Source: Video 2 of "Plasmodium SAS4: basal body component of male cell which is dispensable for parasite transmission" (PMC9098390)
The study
SAS4 is a conserved protein linked to basal body formation in many flagellated cells. The authors tag it with GFP at its own gene locus in the rodent malaria parasite, follow it through the life cycle, and delete the gene to test its function. Male gametocytes, once activated, replicate their genome three times within about 8 min without nuclear division and build flagella in the cytoplasm.

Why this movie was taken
It is one of two time-lapse movies of male gamete formation, this one at 3–4 min after activation in ookinete medium with xanthurenic acid (the other covers 1–2 min). Live widefield fluorescence, 63× oil objective, single panel. Green is SAS4-GFP; blue is presumably DNA (the nucleus), as the file has no colour label. Methods give one frame every 5 s for 10 cycles, but this file has 15 frames, so the interval is unsure. No clock or scale bar is visible in the frames supplied.

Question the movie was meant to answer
Where is SAS4-GFP relative to the nucleus, and does its arrangement change during this interval?

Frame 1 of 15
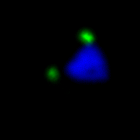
This male gametocyte is preparing to make eight flagellated gametes from one cell, and it already holds its SAS4-GFP in two separate foci outside most of the DNA-stained nucleus. In earlier work on *Plasmodium*, activation prompts a cytoplasmic organising centre at the nuclear envelope to build basal bodies de novo. Each basal body seeds an axoneme, while its partner spindle pole inside the nucleus pulls on the replicating chromosomes. As successive spindles form, the basal body groups are shared out around an undivided nucleus, so each genome can leave with one flagellum. In other organisms, SAS4 binds tubulin and helps assemble and lengthen centriole walls, so the tagged protein probably marks these basal body sites, and the movie asks whether they rearrange.

One focus is brighter, slightly elongated and abuts a tapered corner of the nucleus, as expected if a spindle pole tethers it there; spindle force may also shape that corner. The other is dimmer and separated from the DNA by a gap. Two foci suggest that an original cluster has already split, though that happened before this frame. The dimmer one may hold less SAS4 or lie out of focus, and neither blob resolves individual basal bodies.

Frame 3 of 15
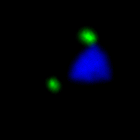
The gametocyte's two SAS4-GFP foci move apart in this view while staying two: the dimmer one shifts steadily around the lower side of the nucleus, while the brighter one barely moves and stays against its tapered DNA corner. This could be basal body groups being spread around the undivided nucleus, probably driven by a spindle elongating between their partner poles inside it, though neither microtubules nor spindle poles are labelled. The DNA corner nearest the moving focus shifts the same way, suggesting that they are mechanically linked, yet the distance from that focus to the DNA grows by about a third. Since the stain shows DNA and not the nuclear envelope, the focus could still be anchored to envelope beyond the chromatin.

Tilting of the cell could produce much of the same change. Both foci brighten together, by roughly a third and a quarter, and the darker pocket within the DNA fades, so a shared change in focus or display explains the brightening better than SAS4 recruitment to one site.

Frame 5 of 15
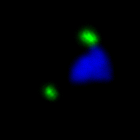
The gametocyte keeps spreading its two SAS4-GFP foci: the dimmer one moves outward by a similar step in each frame, while the brighter one stays against its DNA corner. Most of the separation therefore comes from one side, as if one pole were held and the other pushed or pulled away. An elongating spindle could do this, but so could cytoplasmic microtubules, and a tilting cell could still contribute.

The nearest DNA corner reaches briefly toward the moving focus, then rounds up and falls back as the focus travels on, so the gap ends wider. This weakens my earlier suggestion that the corner and focus are mechanically linked, although envelope free of chromatin could still bridge the gap.

The DNA now narrows below the brighter focus and indents on the flank facing between the foci, perhaps from force on the chromatin, but it remains one mass. Both foci brighten together and then dim slightly together, which points to a shared imaging change and gives no sign of SAS4 recruitment to either site.

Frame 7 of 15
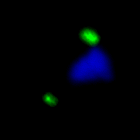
The gametocyte carries on separating its two SAS4-GFP foci, again mostly by moving the dimmer one, whose second step is shorter than its first. One short step cannot show that the driving force is fading. The brighter focus only edges outward and still touches its DNA corner. Continued travel in one direction fits basal body groups being shared out, probably by an elongating spindle, though slow tilting remains possible.

The dimmer focus now looks clearly elongated, with a compact SAS4-rich spot near one end and a fainter tail. Several unresolved basal bodies, or an extended organising centre preparing to split again, could look like this. Its long axis has turned until it lies almost squarely across the line joining the foci, an orientation the brighter focus already had, as planar arrays facing a spindle might. Both foci look slimmer rather than longer, and their edges sharpen together, so optics or display may exaggerate the elongation. Neither has split.

The DNA dims slightly and stays one mass, so the foci are separating without nuclear division.

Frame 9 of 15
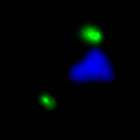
The gametocyte keeps pushing its two SAS4-GFP foci apart, but now both contribute: the brighter focus shifts outward about as far as the dimmer one. This revises the picture of one held pole and one mobile pole, and better fits a spindle, or other microtubules, pushing both ways, though tilting remains possible. The brighter focus also loosens from its DNA corner, keeping only a faint edge against it, so its link, if intact, probably runs through nuclear envelope that the stain does not show.

The dimmer focus keeps its compact spot and fainter tail throughout, which makes uneven SAS4 packing more credible. The brighter focus gathers its strongest signal toward one end, perhaps as clustered basal bodies, but softer outlines suggest a focus change and neither focus splits.

The DNA brightens, probably also from focus, and its flank facing between the foci indents again. It stays one mass, so the foci are still spreading without nuclear division.

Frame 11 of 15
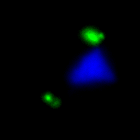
The gametocyte stops spreading its two SAS4-GFP foci. They are at or near their widest one frame earlier, then come slightly closer, mainly because the dimmer focus swings back toward the nucleus. The brighter one also settles slightly back toward its DNA corner. My earlier picture of steady pushing now looks too strong: a spindle at full length could pause or recoil, but a rocking cell would shorten the distance in the same way.

Each focus instead shows more internal structure. The dimmer one now has a compact SAS4-rich lobe joined by a slight waist to a fainter lobe, and the brighter one shows a small knob at its outer end. Basal bodies beginning to sort into subgroups for the next spindle round could produce this, as could a focus change revealing existing structure. The lobes remain connected, so neither focus has clearly split.

The DNA's indented flank straightens, so that dent was not a lasting division furrow, and the DNA remains one mass. A very faint wisp of DNA signal now extends from the corner nearest the dimmer focus into the gap. It may be a thin arm of the nucleus still reaching toward that focus, which partly revives the idea of a link, although the DNA edge is also blurrier here.

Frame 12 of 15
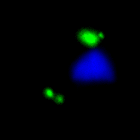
The gametocyte now appears to be dividing its dimmer SAS4-GFP focus into two subgroups, while its brighter focus is shedding a small knob. In the dimmer focus, the two lobes move about a third farther apart and only a faint bridge joins them, with roughly two thirds of the SAS4 in one lobe and one third in the other. In the brighter one, the knob stays in place while the main mass shifts away from it, leaving a narrow neck. Wider spacing favours real sorting of basal bodies over sharper focus alone, though tilting could also reveal lobes that were already separate.

The dimmer focus splits across the line between the original foci, which would fit a second-round spindle pulling two basal body groups apart. The knob is harder to fit: it leaves obliquely and carries no more than about 6% of its focus's signal, far below an equal share. In the companion movie at 1–2 min, a similar knob appeared on one focus and could no longer be made out a few frames later, so this one may not be a lasting basal body group.

The original foci draw closer again as the dimmer one swings toward the nucleus, so their spreading has reversed in this view. The nearest DNA corner retracts and rounds, but the DNA stays one mass: SAS4 is being partitioned without nuclear division.

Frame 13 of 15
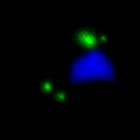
The gametocyte now resolves its SAS4-GFP into three substantial sites and one small fragment. In the dimmer focus the bridge all but disappears and the two lobes move about 40% farther apart, while the brighter focus lets its small knob come clear of the main mass. The loss of the bridge looks real, because faint signal elsewhere is easier to see in this frame and the fainter lobe keeps its brightness. A simple tilt is now less likely, since the two original sites draw closer together while the spacing within each one widens.

Division of the dimmer focus into two comparable parts fits a second-round spindle sharing out its basal body group. In earlier work on *P. berghei*, eight basal bodies assemble together and start as two groups of four, which become pairs at the second round (PMC8789139), so splitting needs no new basal bodies. The brighter focus has not divided in that way: about 93% or more of its signal stays in the main mass. Both foci change at almost the same time, but kinetochore imaging found that the later rounds are not synchronous (PMC7340582), so this match in timing may be coincidence.

The brighter main mass stays against the DNA tip, while the opposite flank curves inward. The DNA remains one mass, so SAS4 is being shared out around an undivided nucleus.

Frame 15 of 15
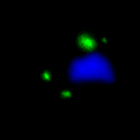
The gametocyte drives the two halves of its dimmer SAS4-GFP focus much wider: about 60% farther apart, in two similar steps. One member travels along the flank of the nucleus toward the brighter focus and covers most of the distance, while the other edges around the nearest DNA corner, so the pair spreads partly around the DNA. An elongating second-round spindle could do this, with basal bodies riding outside on its poles, though no microtubules are labelled. Sharpening focus alone would not move the centres this far. In the frame between, a very faint wisp of DNA signal again reaches out from that corner, perhaps a thin arm of nucleus near the spreading pair.

The brighter focus does not follow. Its small fragment moves only about a tenth farther away, stops by the last step and loses about 40% of its signal, more than the main mass does. Known equal sharing would give each second-round site two basal bodies, yet the fragment holds only about 5% of the combined signal. It may be leaving focus, or may be a scrap of SAS4 rather than a basal body pair. The brighter group has therefore probably not yet divided, and the two sides of the nucleus may run through this round at different times.

The DNA rounds its shoulder toward the dimmer pair and keeps a shallow dent underneath but stays one mass: SAS4 has gone from two sites to three clear ones and a fragment without nuclear division.

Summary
This activated male gametocyte distributes SAS4-GFP around one undivided nucleus while preparing for eight flagellated gametes. In earlier *P. berghei* work, eight basal bodies form together in the cytoplasm, pair with spindle poles inside the nucleus as two groups of four, and are shared out by successive spindles (PMC8789139). SAS4 forms a ring within each basal body there, so the foci probably mark these groups.

The movie falls within 3–4 min after activation. At 5 s per frame it would last about 70 s, but the interval is unsure. From frame 1 to about 10, two existing foci move roughly 60% farther apart, the dimmer one travelling most. They then draw closer in this view, ending near their starting separation. The dimmer focus develops lobes, nearly separates by frame 12, resolves into two comparable sites by 13 and spreads them widely by 15. The brighter focus stays almost whole and releases only a small fragment, about 5–7% of its signal. The DNA changes outline but stays one mass. Spindles probably drive this, though they are unlabelled; other work finds basal body (SAS4) and spindle (EB1) movements coordinated (PMC10499817).

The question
The movie answers partly. SAS4-GFP lies outside most of the DNA throughout: the brighter focus stays against or very close to a DNA corner, while the dimmer one sits apart (frames 1, 5, 9). Its arrangement does change, from two foci to three clear sites and a faint fragment around one DNA mass (frames 11–13, widest at 15). The dimmer focus's division is convincing. The fragment cannot be counted as a fourth basal body group: a similar knob appeared in the companion 1–2 min movie and could no longer be made out within a few frames.

A single focal plane and possible cell tilt leave the distances uncertain, and shared brightness changes between frames rule out reading SAS4 recruitment. Without envelope, spindle or basal body markers, the movie cannot show attachment, driving force or basal body number, nor whether SAS4 is needed.

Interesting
1. The dimmer focus divides while the brighter one keeps about 93% or more of its signal together (frames 12–15). The two sides may enter the second round at different times, as kinetochore imaging reported non-synchronous later rounds (PMC7340582). The fragment may be a scrap of SAS4 or a site leaving focus. Low to moderate confidence; test with z-stacks and expansion microscopy, counting basal bodies with a second marker such as SAS6.

2. The original foci approach each other as the dimmer one splits (frames 11–13). The first spindle may shorten or disassemble before the second round, letting the nucleus relax. Low to moderate confidence, since tilt also shortens distances; test with 3D imaging of SAS4 alongside a spindle marker such as EB1.

3. The dimmer focus turns its long axis across the line joining the foci well before splitting, and divides along that axis (frames 7–12), across a gap from the DNA into which only a very faint DNA wisp reaches (frames 11, 14). Organising centres may set the next division axis early while anchored to chromatin-poor envelope. Moderate confidence in the orientation, low in the anchoring; test with a nuclear pore marker and volume electron microscopy across many cells.

